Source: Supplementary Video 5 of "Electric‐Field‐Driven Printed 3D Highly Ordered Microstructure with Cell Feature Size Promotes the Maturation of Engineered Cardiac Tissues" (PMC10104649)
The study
The authors print ordered polylactic acid (PLA) fibre grids at micrometre scale, seed them with cardiomyocytes derived from human induced pluripotent stem cells (hiPSC-CMs), and examine the cells' organisation and calcium handling.

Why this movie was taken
It records spontaneous calcium activity after longer culture, 14 days in the scaffold (34 days from the start of differentiation). Cells are loaded with the calcium dye Fluo-4 AM (green, brighter when calcium rises). Single panel, one fluorescence channel; no drug or stimulation is mentioned. The crossing bars are the printed PLA grid on which cells are attached; the cell-culture scaffolds are described as having fibres about 20 µm wide and 80 µm spacing. Imaging was at room temperature; the general method gives 20 images per second, but the rate for this file is not stated. The printed clock, read as minutes:seconds, runs from 00:00 to 01:02. No scale bar.

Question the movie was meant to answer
How does the calcium signal behave over time, and across the field, in cells cultured in the scaffold for 14 days?

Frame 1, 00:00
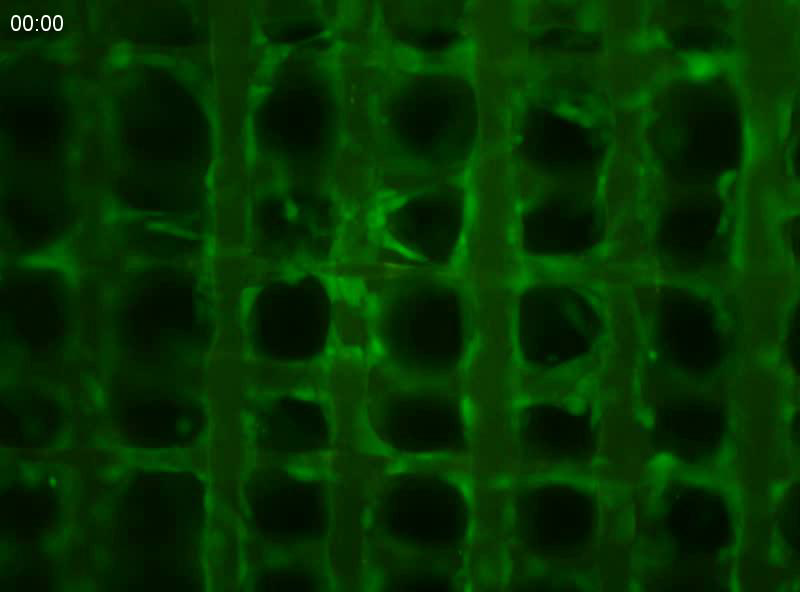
The hiPSC-cardiomyocytes have settled along the PLA fibres as a connected lattice: Fluo-4-loaded cells line the fibre edges, fill the corners where fibres cross so that many pores look rounded, and in places stretch thin processes across the openings. The fibres themselves give a duller, even glow, which may be cells above or below them or the polymer's own fluorescence.

In cardiomyocytes generally, each action potential opens L-type calcium channels, and the entering calcium triggers a larger release from the sarcoplasmic reticulum through ryanodine receptors. SERCA and the sodium-calcium exchanger then clear it, so Fluo-4 brightens and fades with each beat. hiPSC-CMs are immature enough to fire spontaneously, and gap junctions can pass excitation between neighbours. The movie therefore tests whether cells on separate fibres act as one electrically coupled sheet, rising together, or as independent groups, and whether the rhythm is regular.

At this moment cells along most fibre edges are bright at once, with no single region far above the rest. That could be a shared calcium transient or simply the resting brightness of well-loaded cells, because one frame offers no diastolic level to compare with. The brighter clusters beside some fibres could equally reflect thicker cell layers or more dye, since Fluo-4 is not ratiometric. Later frames will show each cell's baseline.

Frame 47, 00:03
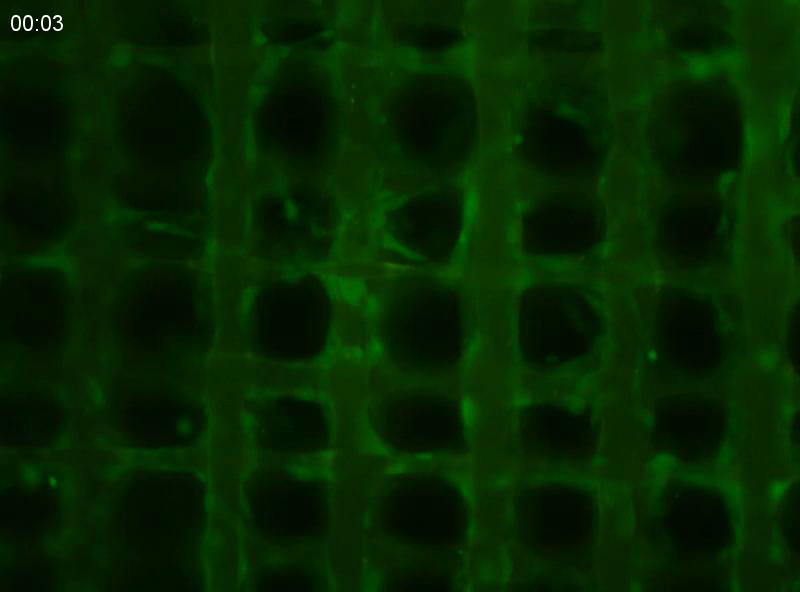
The cardiomyocytes are beating as a coupled group. Fluo-4 falls along the whole lattice until just after 00:01, rises again everywhere within about 0.7 s, then fades more slowly to a dim state at 00:03. The opening frame was therefore within a calcium transient already declining; the dim state now is closer to diastole, though the signal is still falling.

The fast rise and slower fall fit triggered release through ryanodine receptors, followed by removal through SERCA and sodium-calcium exchange, which room temperature probably slows. Cells on separate fibres and those bridging pores brighten together, with no front visible at these intervals. This points to electrical coupling, probably through gap junctions, though a fast wave could be missed.

The fibre cores brighten by only a quarter or so while the brightest cells beside them roughly double, favouring polymer fluorescence for much of that glow, with some blurred cell light added. Some clusters remain brighter even when dim, so thickness or dye loading contributes there. One upstroke after a decline suggests a cycle somewhat over two seconds, but regularity needs more beats.

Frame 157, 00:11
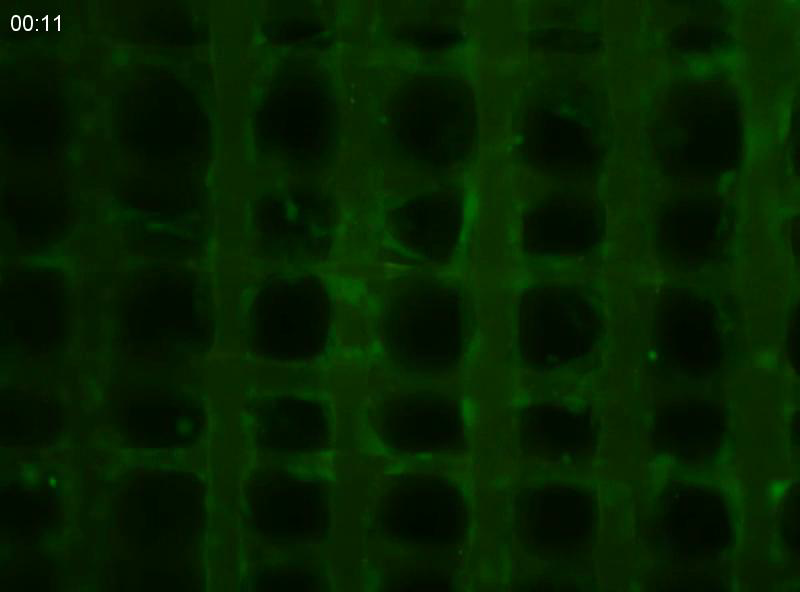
The cardiomyocytes keep firing as one coupled group and sit near diastole at 00:11 after three more whole-lattice calcium transients. Their upstrokes fall at about 00:04, 00:06.4 and 00:08.9, so the beats are only 2.4 to 2.5 seconds apart, or about 24 to 25 per minute. In each, Fluo-4 climbs for roughly half a second and then falls for nearly two seconds until the next release.

Cells lining separate fibres and those bridging pores still rise together, with no resolvable wavefront, which strengthens the case for coupling. A cell stretched toward one central pore roughly doubles its signal, a large swing that may mean stronger release or simply less background. A few isolated rounded bodies change little, so they are probably dead or non-cardiac cells outside the network.

One tiny body in a lower pore does something different: it appears during the beat at 00:04 and fades over the following seconds, more slowly than the lattice, so it probably handles calcium on its own. The lattice is dimmer than at 00:03, partly because the earlier decline was unfinished and partly because each trough lies slightly below the last, as bleaching would produce.

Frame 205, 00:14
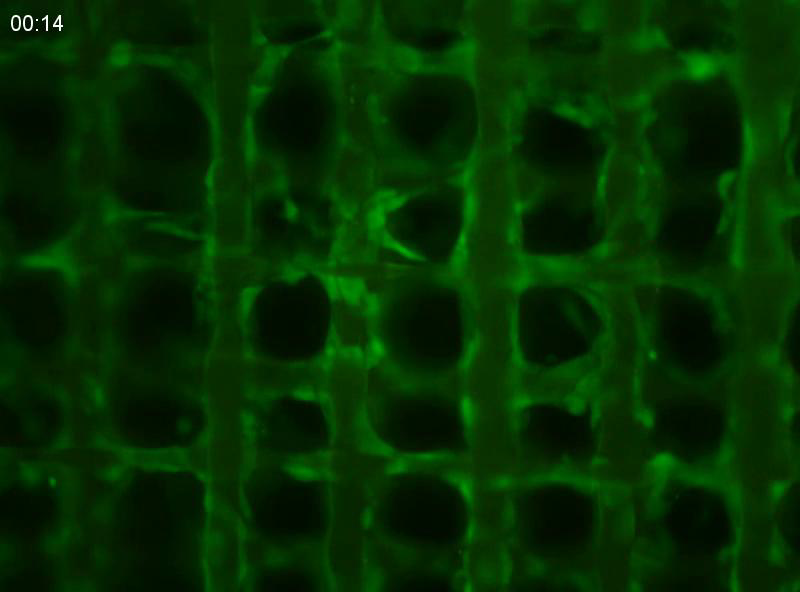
The cardiomyocytes complete one shared calcium transient and begin another, so the lattice is caught bright this time. Fluo-4 jumps from near diastole to a high level in about half a second after 00:11, fades for about two seconds to a trough just before 00:14, then climbs again across separate fibres and pore-bridging cells and is just past a similar peak. The interval between upstrokes is about 2.7 seconds, slightly longer than the 2.4 to 2.5 seconds before, so the pacemaker is regular but may be slowing.

Midway through the second rise, cells in all parts of the field are already partly bright, again without a resolvable front. The trough is slightly lower than at 00:11, so the longer wait may have let SERCA and sodium-calcium exchange clear a little more calcium, although bleaching would lower it too. Peaks also decline slightly, while the size of the rise is kept; a fading background therefore explains the dimming better than weaker release. The fibres show no obvious bending, so contraction cannot be judged from this signal.

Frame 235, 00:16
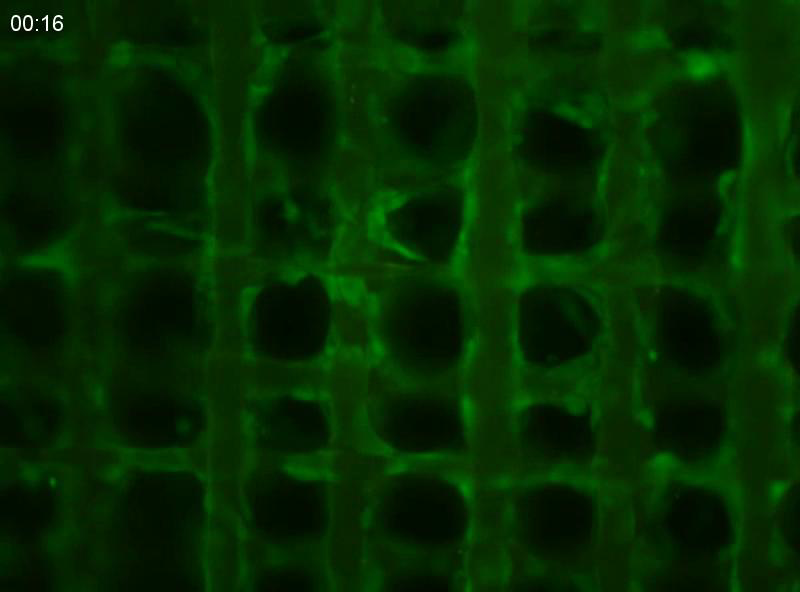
The cardiomyocytes complete another shared calcium transient and fire again, so the lattice is caught early in a new release. From the high level at 00:14, Fluo-4 drops most steeply over roughly the next second. It then tails off slowly to a trough in which the cells bridging the central pore nearly fade into the fibre glow. That shape would fit SERCA and sodium-calcium exchange removing calcium quickly while it is high, then more slowly as it nears the diastolic level.

The next upstroke carries Fluo-4 about two-thirds of the way from this trough to its next peak in roughly 0.4 s, across separate fibres and bridging cells alike, with no clear front. The interval from the last upstroke is about 2.7 seconds, as in the previous cycle and a little longer than the earliest beats, so one shared pacemaker still sets the rhythm. A few small bodies change little while the cells around them dim and recover, which argues against lamp flicker. The lower signal now probably means release is still rising, rather than a weaker beat.

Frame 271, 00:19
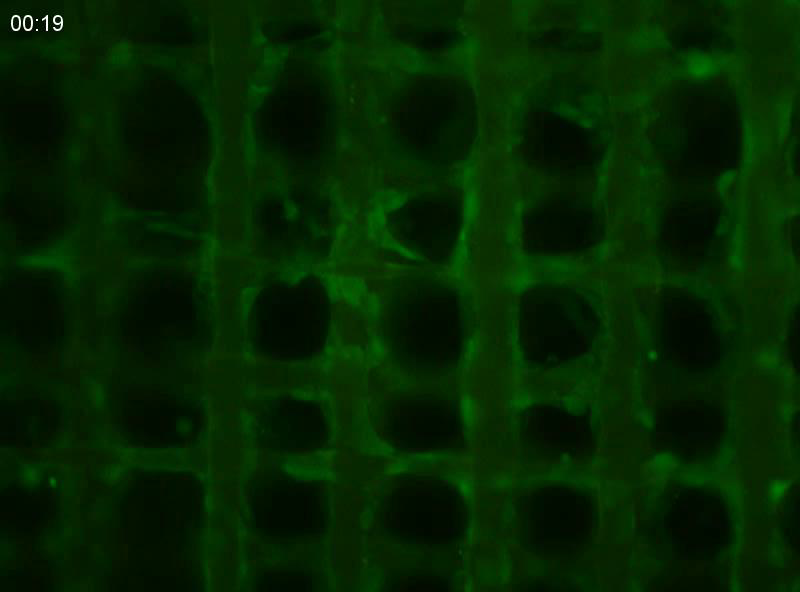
The cardiomyocytes complete the release they had begun at 00:16, clear it, and start another shared beat, so the current frame again catches an early upstroke. Fluo-4 climbs for about 0.3 s beyond the 00:16 level before declining, which confirms that the earlier, lower signal was a rise in progress and not a weaker beat. The decline then takes about two seconds, until the cells bridging the central pore almost merge with the fibre glow.

From that trough, cells on separate fibres brighten again together at 00:19, about 2.8 seconds after the previous upstroke. One dominant rhythm therefore persists, probably from a pacemaking cell or cluster whose excitation spreads through gap junctions, but its interval is lengthening slightly. Cells around the central pore recover conspicuously while some thin processes in a neighbouring pore remain faint, but low dye content could explain this as well as a short conduction delay.

One exception interrupts the shared decay: the tiny body in the lower pore brightens at about 00:18 while the lattice is still falling and stays lit. It probably has its own calcium rise, or drifts into view, and its neighbours on the fibre do not follow it.

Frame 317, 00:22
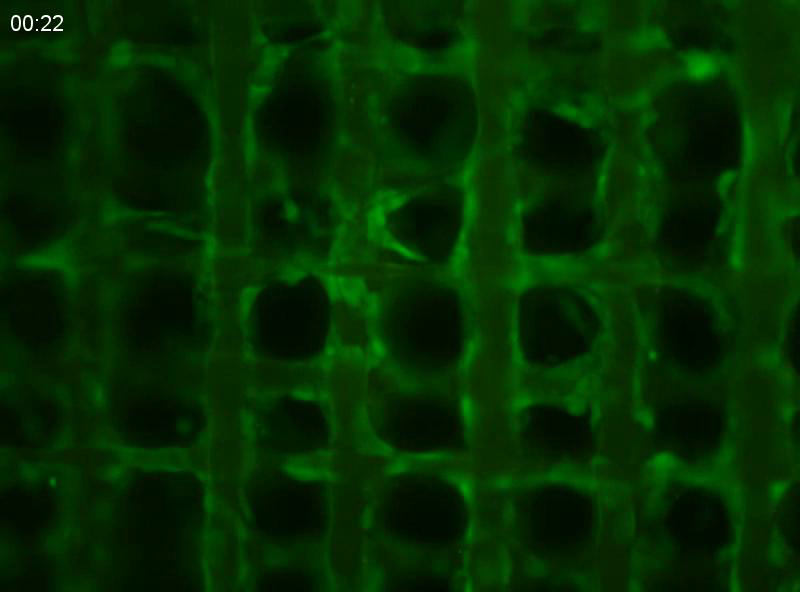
The cardiomyocytes finish the release begun at 00:19, clear it and fire together again, so the lattice is now caught high on the next transient. Fluo-4 reaches its peak a little over half a second after the 00:19 frame, loses about a third of the rise over the next half second, and takes about two seconds in all to reach a trough at 00:22, where pore-bridging cells nearly merge with the fibre glow. The next upstroke takes about half a second. This slower clearance still fits SERCA and sodium-calcium exchange limiting the decay.

The thin processes in the neighbouring pore, faint at 00:19, brighten with the rest and fade with them, so they probably belong to coupled, dye-loaded cells. They were also faint midway through the decay, which weakens the case for a conduction delay. The beat interval is now close to 3 seconds, against about 2.4 at the start, so the shared pacemaker appears to be slowing steadily and not merely wandering. Peaks remain similar, with no skipped or extra beat.

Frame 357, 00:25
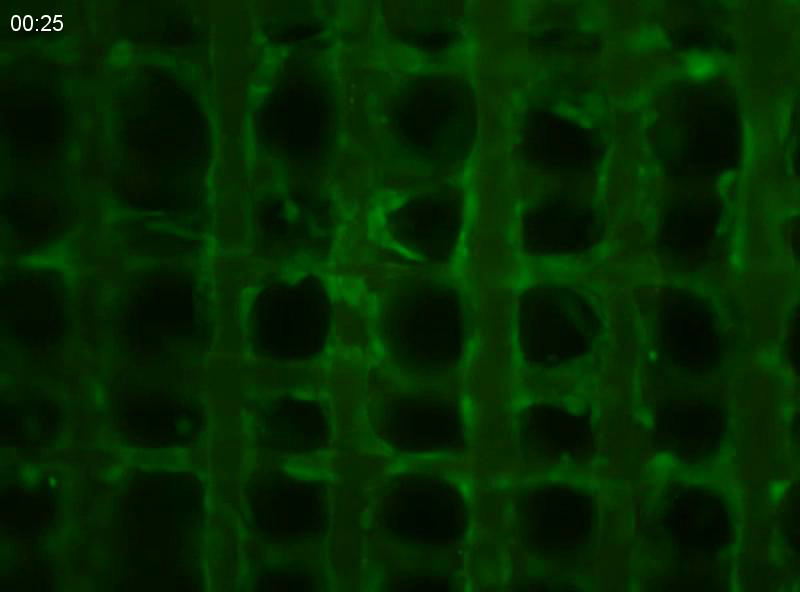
The cardiomyocytes complete another shared beat and start the next, so the lattice is caught partway up a fresh calcium release. Fluo-4 peaks just after the 00:22 frame, slips, then drops most steeply just before 00:24. It tails off more slowly to a trough at 00:25, when the pore-bridging cells are barely visible. The steep-then-slow fall repeats, as expected if SERCA and sodium-calcium exchange work fastest while cytosolic calcium is high.

Within about half a second of the trough, cells on separate fibres and across pores brighten together, again with no visible front. This upstroke comes about 3.1 seconds after the last, slightly longer again, so the pacemaker now runs near 20 beats per minute, slow partly because of room temperature. The signal now is somewhat below the 00:22 level, most likely because release is still rising, though a smaller transient cannot yet be excluded.

The tiny body in the lower pore, lost against the bright fibre at the peak, brightens again while the lattice falls and stays lit through the trough. Its timing is not tied to the network's beats, so it is probably a separate cell.

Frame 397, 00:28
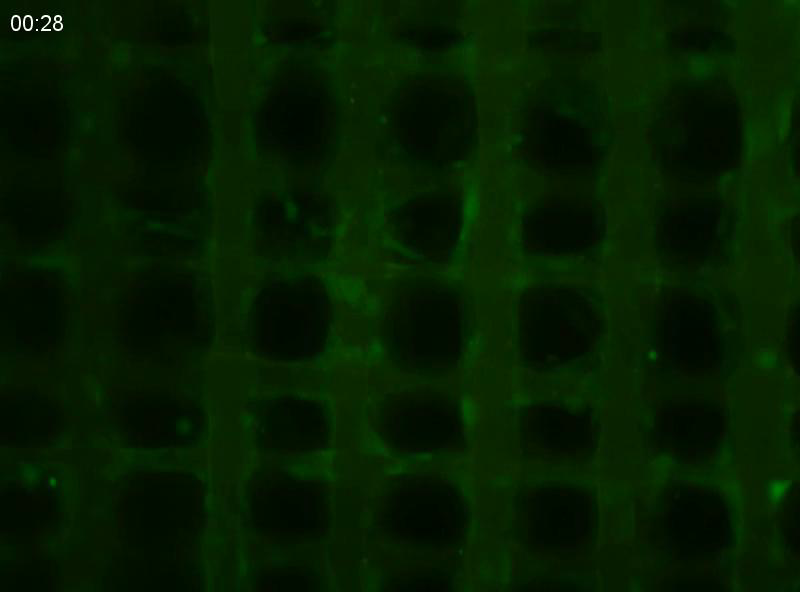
The cardiomyocytes finish the release begun at 00:25, clear the calcium and rest near diastole, with no new beat yet. Fluo-4 climbs for about another third of a second after the 00:25 frame and peaks in cells lining separate fibres and in those bridging pores. The lower 00:25 signal was therefore a rise in progress, not a smaller beat. After a slight early fall, the signal drops most between about 00:26 and 00:27, then tails into the trough at 00:28, as SERCA and sodium-calcium exchange probably have less cytosolic calcium left to remove.

Cells in almost all regions decline together, leaving the steady fibre glow and a few nearly constant bodies, including a bright one beside the outermost fibre, which are probably outside the beating network. The tiny body in the lower pore now fades and disappears as well, ending its separate episode. The last upstroke came at about 00:25.6, so this cycle has already lasted nearly 3 seconds, and the pacemaker shows no sign of returning to its faster early rhythm.

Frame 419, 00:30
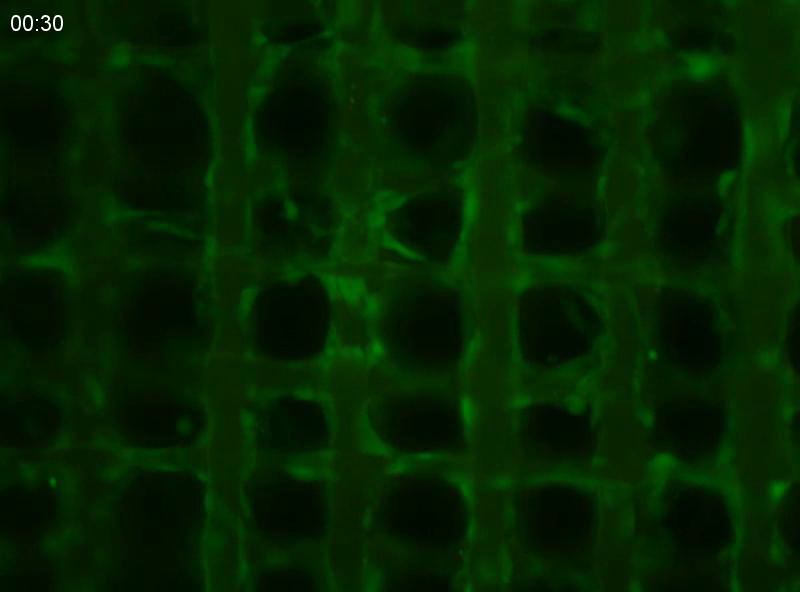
The cardiomyocytes fire another shared beat and are now partway through clearing it. Starting near diastole at 00:28, Fluo-4 makes most of its rise within about a third of a second and peaks by about half a second. Cells lining separate fibres and those bridging pores rise together with no resolvable front, so coupling still holds. This upstroke follows the last by a little over 3 seconds, again at the longer end of the pacemaker's range.

The decay starts gently: the signal slips only slightly over the next third of a second, then declines steadily, and at 00:30 the pore-bridging cells still stand well above the fibre glow. This early shoulder qualifies my idea that removal is simply fastest when calcium is highest. Release or calcium entry during a long action potential may still partly offset SERCA and sodium-calcium exchange, or Fluo-4 near saturation may flatten the peak. The signal alone cannot separate these.

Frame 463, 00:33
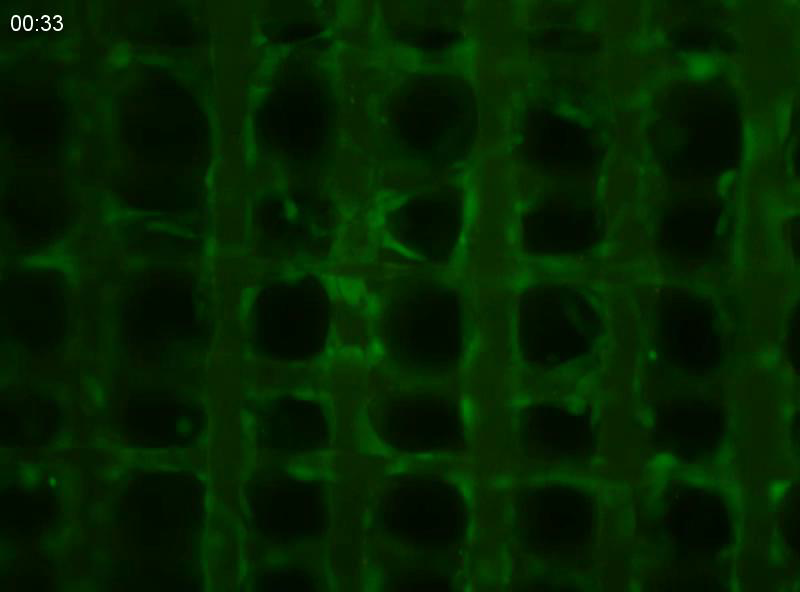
The cardiomyocytes finish clearing the 00:28 beat, pause near diastole, fire together again and are now clearing the new release. Fluo-4 falls to a low level by about 00:31 and changes little for roughly half a second. It then reaches a high level by 00:32, an upstroke of half a second or less, in cells lining separate fibres and bridging pores alike. No front is visible. The signal has lost about a quarter of its rise half a second after the peak and falls further by 00:33, with the pore-bridging cells still above the fibre glow.

This upstroke follows the last by about 3.2 seconds, compared with 2.4 early in the movie, so the shared pacemaker is slowing gradually. The quiet pause suggests the extra time lies partly between transients, perhaps through slower diastolic depolarisation. Cooling, light exposure or calcium buffering by the dye could contribute, but the movie cannot distinguish them.

During that pause a small spot on the fibre edge beside the central pore brightens while its neighbours are still fading, and then joins the shared upstroke. This may be local calcium release in one cell between beats; the neighbours do not follow it, so it is no evidence of the pacemaker.

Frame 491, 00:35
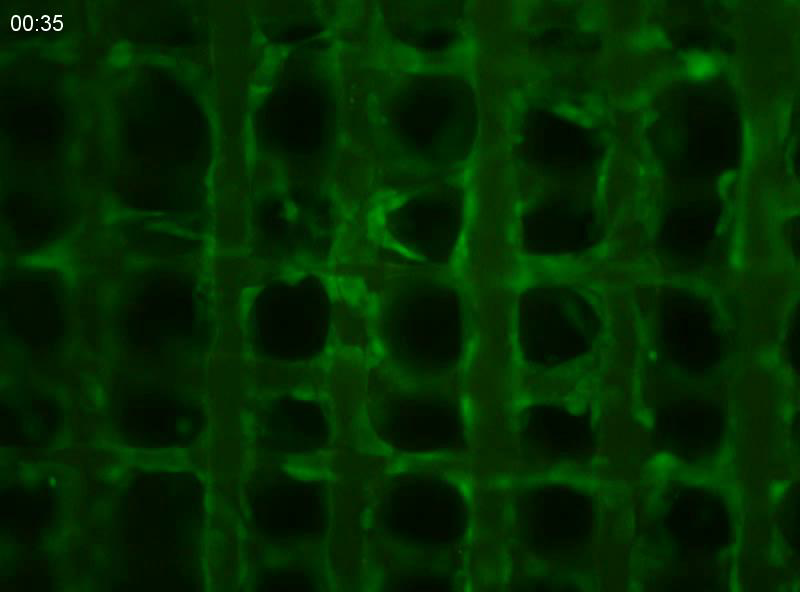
The cardiomyocytes clear the remaining calcium from the previous release and then fire together again. Fluo-4 falls steadily until about 00:34 and then creeps down to its lowest level just before 00:35, where the pore-bridging cells almost merge with the fibre glow. This slow tail fits SERCA and sodium-calcium exchange working near the diastolic level. The next release carries the signal from that trough to well above its 00:33 level within about half a second. Cells on separate fibres and across pores are already bright together, so no front is resolved, while a small bright body beside one fibre stays nearly constant.

This upstroke follows the last by about 3.3 seconds, marginally longer than the 3.2 seconds before it, so the gradual slowing continues by a few hundredths of a second per beat. The rebound rises as far above its trough as in earlier beats, which argues against failing release. Peak and trough have both crept down since the start, more likely through bleaching than through loss of releasable calcium.

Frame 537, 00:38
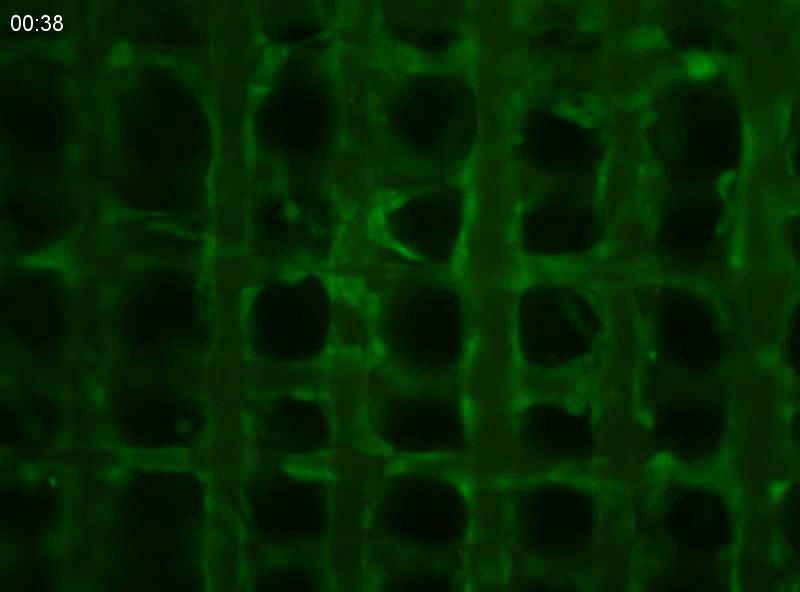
The cardiomyocytes finish the release begun at 00:35, clear it and fire another shared beat, so the lattice is caught on a new upstroke. Fluo-4 rises slightly above its 00:35 level and is back near it after about half a second, then falls most steeply before about 00:37. It fades more slowly until just after 00:38, when pore-bridging cells almost merge with the fibre glow. The gentle start to the decline recurs, so it belongs to the normal transient here, though prolonged release, calcium entry and dye saturation all remain possible.

The next rise restores most of the signal within about half a second, on separate fibres and across pores, without a resolved front. Even a rounded, bright cell or cluster near one fibre crossing fades and recovers with the rest, so shape alone does not mark a cell as outside the network. The interval is about 3.3 seconds, again slightly longer than the one before, so the pacemaker's slowing continues in small steps and has not levelled off.

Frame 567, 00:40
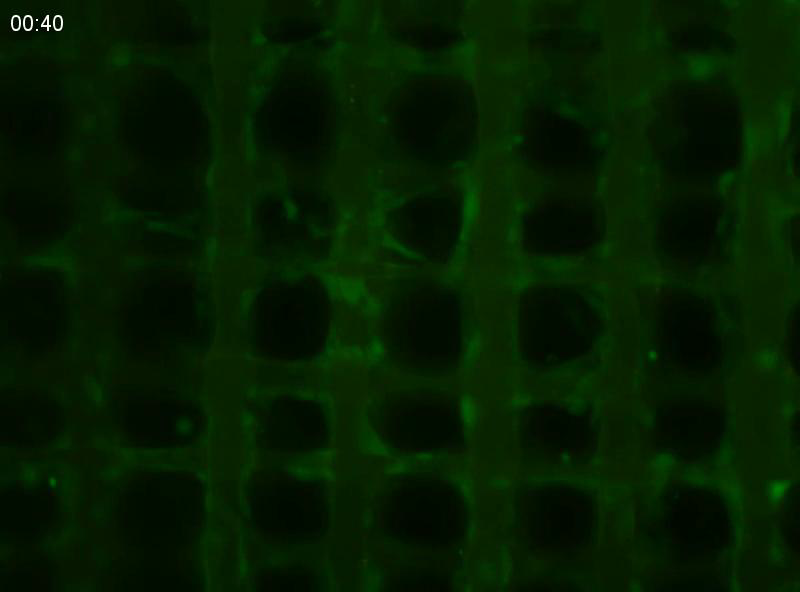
The cardiomyocytes complete the release they had begun at 00:38 and then clear it, reaching a near-diastolic state with no new beat yet. Fluo-4 climbs for about another third of a second, so the 00:38 level was again a rise in progress. It slips only slightly over the next third of a second, then declines through 00:39 and is still creeping down at 00:40. Cells on separate fibres and across pores peak together, so activation shows no delay that one beat can resolve.

The rounded cluster by the fibre crossing fades with the network, while a tiny body beside one fibre mostly holds its brightness. The cells bridging the central pore lose much of their signal, whereas the patch just below them and some fibre-edge cells stay comparatively visible. More dye or thicker layers probably explain much of this residue, though slower local calcium removal is possible.

The tiny body in the lower pore starts to brighten again as 00:40 arrives, while everything around it dims. It is the one visible source of local calcium activity here; the rest of the field still fits one shared rhythm.

